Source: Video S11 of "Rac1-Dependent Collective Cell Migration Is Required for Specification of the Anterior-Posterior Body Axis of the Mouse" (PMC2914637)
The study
The authors use conditional mouse mutants and live imaging of cultured early embryos to test what the small GTPase Rac1 does in the anterior visceral endoderm (AVE), a group of cells in the visceral endoderm (VE), the epithelium covering the embryo.

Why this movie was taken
It is the mutant counterpart of wild-type movies of the same cells. The embryo is Rac1 VE-deleted (Rac1 floxed/null; Ttr-Cre/+, Rac1 removed in the VE), dissected at e5.6 and cultured. Green is the Hex-GFP transgene, which marks AVE cells. Spinning-disk confocal; each time point is a stack of 22 slices, 2 µm apart, apparently shown as a projection. Frames are 10 min apart; the clock (h:min) runs from 0:00 to 4:20. Left: GFP alone. Right: the same view with individual cells pseudocoloured by hand for tracking and a red-brown line along the embryo's distal border. Proximal is up, the distal tip at the bottom. No scale bar.

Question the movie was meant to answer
When Rac1 is deleted in the VE, how do Hex-GFP cells behave over about 4 h, in position, shape, protrusions and neighbours?

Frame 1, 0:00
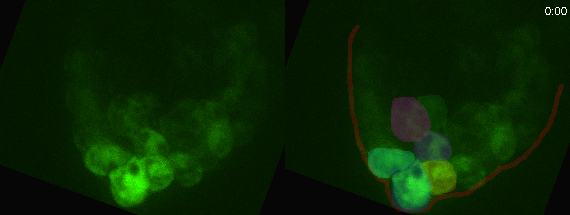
The visceral endoderm (VE) is a one-cell-thick epithelium wrapped around the epiblast of the egg-cylinder embryo. From other work, AVE cells arise at its distal tip, switch on Hex, and then move up one side over about 4 to 5 h, stopping near the border with the extraembryonic ectoderm. There they secrete Nodal and Wnt inhibitors that keep the underlying epiblast anterior. They move within an intact epithelium, sending protrusions forward and exchanging neighbours. Rac1 normally activates the WAVE complex and, through it, Arp2/3, building the branched actin that pushes such protrusions out. Here Ttr-Cre has removed Rac1 from the VE, so the film tests whether AVE cells that have formed can still migrate.

Hex-GFP is on in this mutant, so at least this part of AVE identity does not require VE Rac1. The strongest expressers are grouped at the distal tip, the expected starting place. They are plump and rounded, the brightest bulging beyond the neighbouring contour, and none shows a clear process reaching proximally, though thin or dim ones could be missed in a projection. The round GFP-free space in the brightest cell is probably a vacuole, common in absorptive VE. Dimmer cells lie proximally; six cells are tracked to follow position and contacts.

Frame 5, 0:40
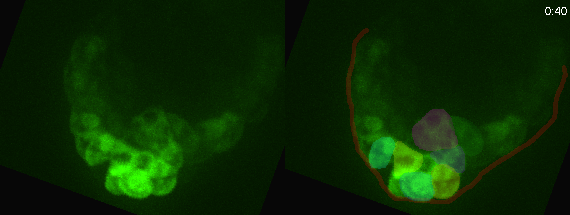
The Hex-GFP cells make no proximal advance in 40 min; they shift and reshape around the distal tip. The brightest cell, bulging at 0:00, becomes flush by 0:20 as the tip flattens and an untracked GFP-positive cell comes into view against its side. The dim proximal cell ends nearly half its own diameter closer to the tip and displaced sideways, opposite to migration. Since several cells shift together and GFP-positive cells become clearer on one flank while others fade on the opposite one, rolling of the embryo probably explains much of this, including the new tip cell.

Contacts along the dim-to-bright tracked chain persist. On the other side, the flank cell stretches over the tip cell at 0:10, and by 0:20 a smaller flank cell is separated from it by another GFP-positive cell. Division could explain this, and VE cells are known to divide during this period (PMC6553843), but no mitotic figure is resolvable; a hidden cell emerging or intercalating is also possible. The GFP bridge beside it runs sideways between cells, so it is not good evidence of a proximally directed protrusion. Without Rac1, the VE cells still change shape, perhaps through cortical tension or mitosis.

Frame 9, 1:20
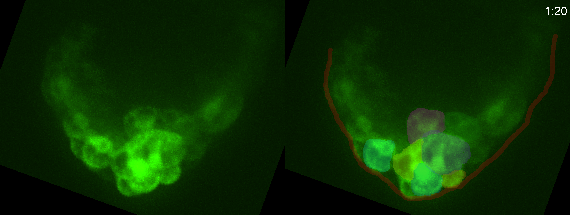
The Hex-GFP cells rearrange locally but still do not migrate. At 1:20 the brightest cell is still at the distal tip, which it shares with the dimmer untracked cell at its side; that cell now has its own rim around a dark, probably vacuolar, space and reaches at least as far distally. The dim proximal cell stays just above the cluster. The broad GFP bridge from the flank to the tip persists to 1:00, then gives way by 1:10, leaving only a thin strand at 1:20. Meanwhile the tracked cell at its tip end lies more closely against the cluster, and the flank cell is left as a rounded neighbour. Cortical tension could draw cells together this way without Rac1-driven branched actin, though the bridge may also have been overlapping cell bodies moving apart in depth.

On the other side, one dim cell abruptly covers a larger area between 1:10 and 1:20 and appears to meet the brightest cell, while its distal neighbour looks smaller. Spreading is possible, but the tip also becomes more pointed, so tilting and overlap in the projection could create the apparent new contact. The spread is broad and sideways, with no distinct proximal process.

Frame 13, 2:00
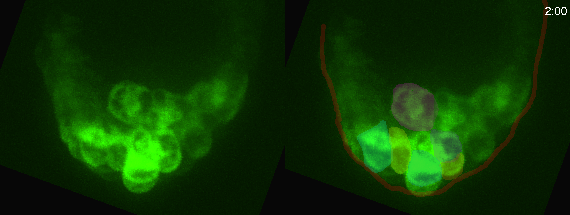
The AVE cells still shift and round up without moving proximally as a group. The brightest cell stays in the distal cluster but is no longer clearly the most distal: at 1:30 the dimmer untracked cell bulges beyond it. From 1:40 that cell seems to slide beneath it, so the bulge at 2:00 has a bright rim and a dim outer crescent and probably contains both cells. The dim proximal cell swells, rounds and moves away by about a third of its own diameter, exposing a small GFP-positive cell in between. Untracked cells on one flank shift the same way while a distal neighbour is lost from view, so tilting probably contributes; this is weak evidence of migration.

The cell outlined as spread sideways at 1:20 stays broad to 1:40, then is drawn compact. By 1:50 its outline and its distal neighbour's divide one round GFP-lined cell between them, so this compaction may be only a change in how the cells were drawn. The GFP bridge to the flank also returns, so its loss at 1:10 was not a lasting separation.

The proximal cell's short irregular points are gone by 2:00, while the flank cell acquires a blunt proximal corner. Cdc42, formins or residual Rac1 could support such small extensions, but none becomes a long process that carries a cell forward.

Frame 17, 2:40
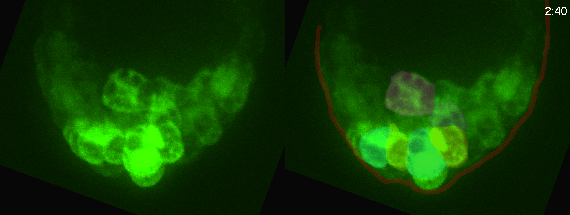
The proximal AVE cell now extends thin proximal processes, but these do not produce migration. The cell turns from round to angular by 2:10 and puts out a narrow proximal process at 2:20 and 2:30, gone at 2:40 and leaving a broad, blunt edge. The process is faint in GFP but real: individual optical sections of this same cell show it too, with a second short point beside it at 2:20 and a forked end. It reaches only about a third of the cell's width, whereas wild-type AVE projections can span cell diameters (PMC4216468). Cdc42, formins or residual Rac1 could build such a filopodium-like extension; what seems missing is a broad, sustained front able to gain traction. The cell ends less than a quarter of a diameter more proximal, and dim flank cells shift the same way, so tilting probably contributes.

The brightest cell stays in the distal bulge, in contact with its tracked neighbours. The flank cell loses its blunt corner and rounds up.

One tracked cell seems to jump proximally at 2:10, yet the GFP-lined cell where it was drawn barely changes. Its outline was probably reassigned, so this is not good evidence of a neighbour exchange.

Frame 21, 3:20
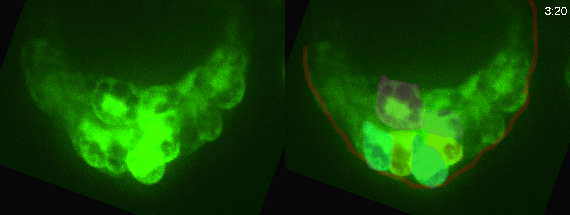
The proximal AVE cell probes again, repeatedly, without migrating. It extends a narrow proximal process at 2:50 and 3:00, rounds up by 3:10, and at 3:20 sends out another thin spike, clearer in single optical sections of this cell than in the projection, where only short corner points show. Rather than following, its body settles back toward the tip by about a third of its diameter between 2:50 and 3:20, closing the gap to the cluster. This reversal weakens the case that its earlier proximal shift was migration, although tilting may contribute to both movements. Thin extensions can evidently form in VE where Rac1 was deleted, perhaps through formins, Cdc42 or leftover Rac1. Without a broad, branched-actin front, they probably cannot build enough traction to pull the cell forward.

GFP in this cell concentrates into a compact patch beside dark, probably vacuolar, spaces. Single sections show the patch within the cell, so another cell overlapping it in depth is unlikely; the cytoplasm, perhaps with the nucleus, is probably crowded aside as fewer, larger vacuoles gather at the proximal edge.

The tip cells stay distal in the same order, packed together, with no clear neighbour exchange. The flank cell becomes taller and angular, but does not advance. The cell linking the tip to the proximal cell brightens by at least a third from 2:50 to 3:20, faster than the VE as a whole. Hex upregulation or closer overlap with the tip cell could each explain that.

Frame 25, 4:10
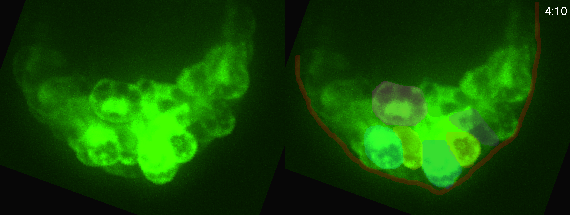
The AVE cells still reshape without migrating: nearly the whole normal migration time has passed, and the brightest cell remains in the distal bulge. The proximal cell cycles from round at 3:40 to a blunt proximal corner at 3:50, stretches toward the cluster at 4:00 and rounds again by 4:10, with almost no net advance. Its compact GFP patch stays beside the dark spaces throughout, so the crowding around its vacuoles is stable.

At the tip, the flank cell and the tip cell's opposite neighbour round up, while the cell between flank and tip narrows. Cortical tension probably persists without Rac1. Very bright GFP now extends from the tip as a column between the proximal cell and its neighbour, clearest at 3:50 and 4:00. The linking cell was already brightening there and the signal is saturated, so more GFP in cells already in place explains it at least as well as cells moving up. A short GFP spur also points obliquely proximally from the cluster from 3:40 onward, but no cell body follows it; it could be a weak protrusion or the bright rim of the vacuolated neighbour it borders.

The tracked linking cell appears to spread sideways at 3:40, after a 20 min gap with no frame at 3:30, then leave the proximal cell. Bright GFP remains where it was drawn, so reassignment of its outline is as likely as a neighbour exchange.

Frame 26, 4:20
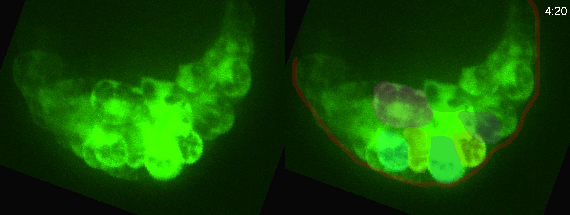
At 4:20 the AVE ends the film where it began, at the distal tip, still active but not migrating. The proximal cell is now about a fifth of its diameter closer to the tip than at 0:00. It stretches obliquely toward the cluster and its compact GFP patch becomes more diffuse, but it sends out no distinct proximal process. The tip and flank cells shift slightly sideways together in unchanged order, probably from embryo drift or rolling. The dim crescent below the brightest cell fills with GFP, perhaps because vacuoles or the overlapping dimmer cell moved in depth.

The oblique spur seen since 3:40 is now a blunt edge, and no cell body followed it. If it was a protrusion, it was unproductive.

Continued reshaping argues against simple cell death or arrest, but it is limited: the cells stay plump and their extensions short and unstable. In the wild-type counterpart, Hex-GFP cells elongate behind broad proximal processes and most of the bright group has left the tip by 4:00; Rac1-null embryos are reported to make no protrusions and to change shape little (PMC4216468). VE Rac1 thus seems needed for effective elongation and protrusion as well as migration, probably through WAVE and Arp2/3, and the thin extensions here may reflect residual Rac1 or other pathways. Actin is not labelled here, so that mechanism remains inferred.

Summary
The AVE is part of the VE, a one-cell-thick epithelium. From other work, its cells move from the distal tip up one side in about 4 to 5 h (PMC3274502), extending protrusions and exchanging neighbours without breaking the sheet, and so position the signals that keep the underlying epiblast anterior. In this Rac1 VE-deleted embryo, Hex-GFP is on, so some AVE identity is present, but the brightest cells are at the tip at 0:00 and still there at 4:20.

The cells are not inert. By 0:20 the bulging tip cell becomes flush with its neighbours, and a GFP-positive cell separates it from the flank cell. A dimmer untracked cell bulges beyond it at 1:30 and seems to slide beneath it by 2:00. The proximal cell drops nearly half a diameter toward the tip by 0:40, rises again by 2:50, then settles back by 3:20. Meanwhile it sends out thin processes at 2:20 to 2:30, 2:50 to 3:00 and 3:20. From 3:40 to 4:20 it rounds and stretches with little net advance. Without Rac1, cortical tension and weak extensions probably persist while directed traction fails.

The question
Largely answered for position: the AVE makes no sustained proximal migration, and the proximal cell ends about a fifth of a diameter nearer the tip than it began. In the wild-type counterpart, the bright Hex-GFP group moves roughly two cell diameters away from the tip by 4:00. Shape and protrusions also differ: wild-type cells elongate behind broad proximal processes, whereas these cells stay compact or rounded. The proximal cell's processes last 20 min or less; optical sections of that cell confirm they are real, but they reach only about a third of its width. Most distal contacts persist after 2:40. Neighbour exchange is less certain: a cell separates the flank and tip cells by 0:20, and the linking cell's apparent departure, first drawn at 3:40 after a missing frame, may be outline reassignment. Rolling complicates small shifts. The Rac1-null movie also keeps rounded cells distal, which supports a Rac1 cause, but each is a single embryo, and leftover Rac1 in this one is not measured.

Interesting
1. Hex-GFP brightens across most cells, although they do not migrate. Total signal above background rises at least threefold from 0:00 to 4:20 (the brightest cells saturate), against about 1.4-fold over 4 h in the wild-type and Rac1-null movies, while the medium beside the embryo stays constant. Normally Hex transcription falls as AVE cells are later displaced sideways from the anterior, while GFP persists (PMC11511681), so cells held at the tip may keep Hex on. Continued GFP accumulation or a change in depth could also explain it. Test with a constitutive nuclear reference reporter and Hex RNA measurements over time.

2. GFP-free spaces appear in several cells; in the proximal cell they become fewer and larger, and its GFP is crowded beside them by 3:20. VE cells normally carry large Lamp2-positive apical vacuoles (PMC8481250), and wild-type Hex-GFP cells here also have dark spaces, so vacuoles are likely but a Rac1 effect is not shown. They may be fusing, or culture may enlarge them. Test with dextran uptake and LAMP1 staining in mutants and littermates.

3. The proximal cell's body does not follow its thin extensions, and it settles back after the second bout. Protrusion may be uncoupled from adhesion or traction, or the extensions may simply be too small. My confidence is low, with one cell. Test with mosaic membrane and F-actin reporters, Rac1 protein staining in the same cells, then inhibit formins or Cdc42.

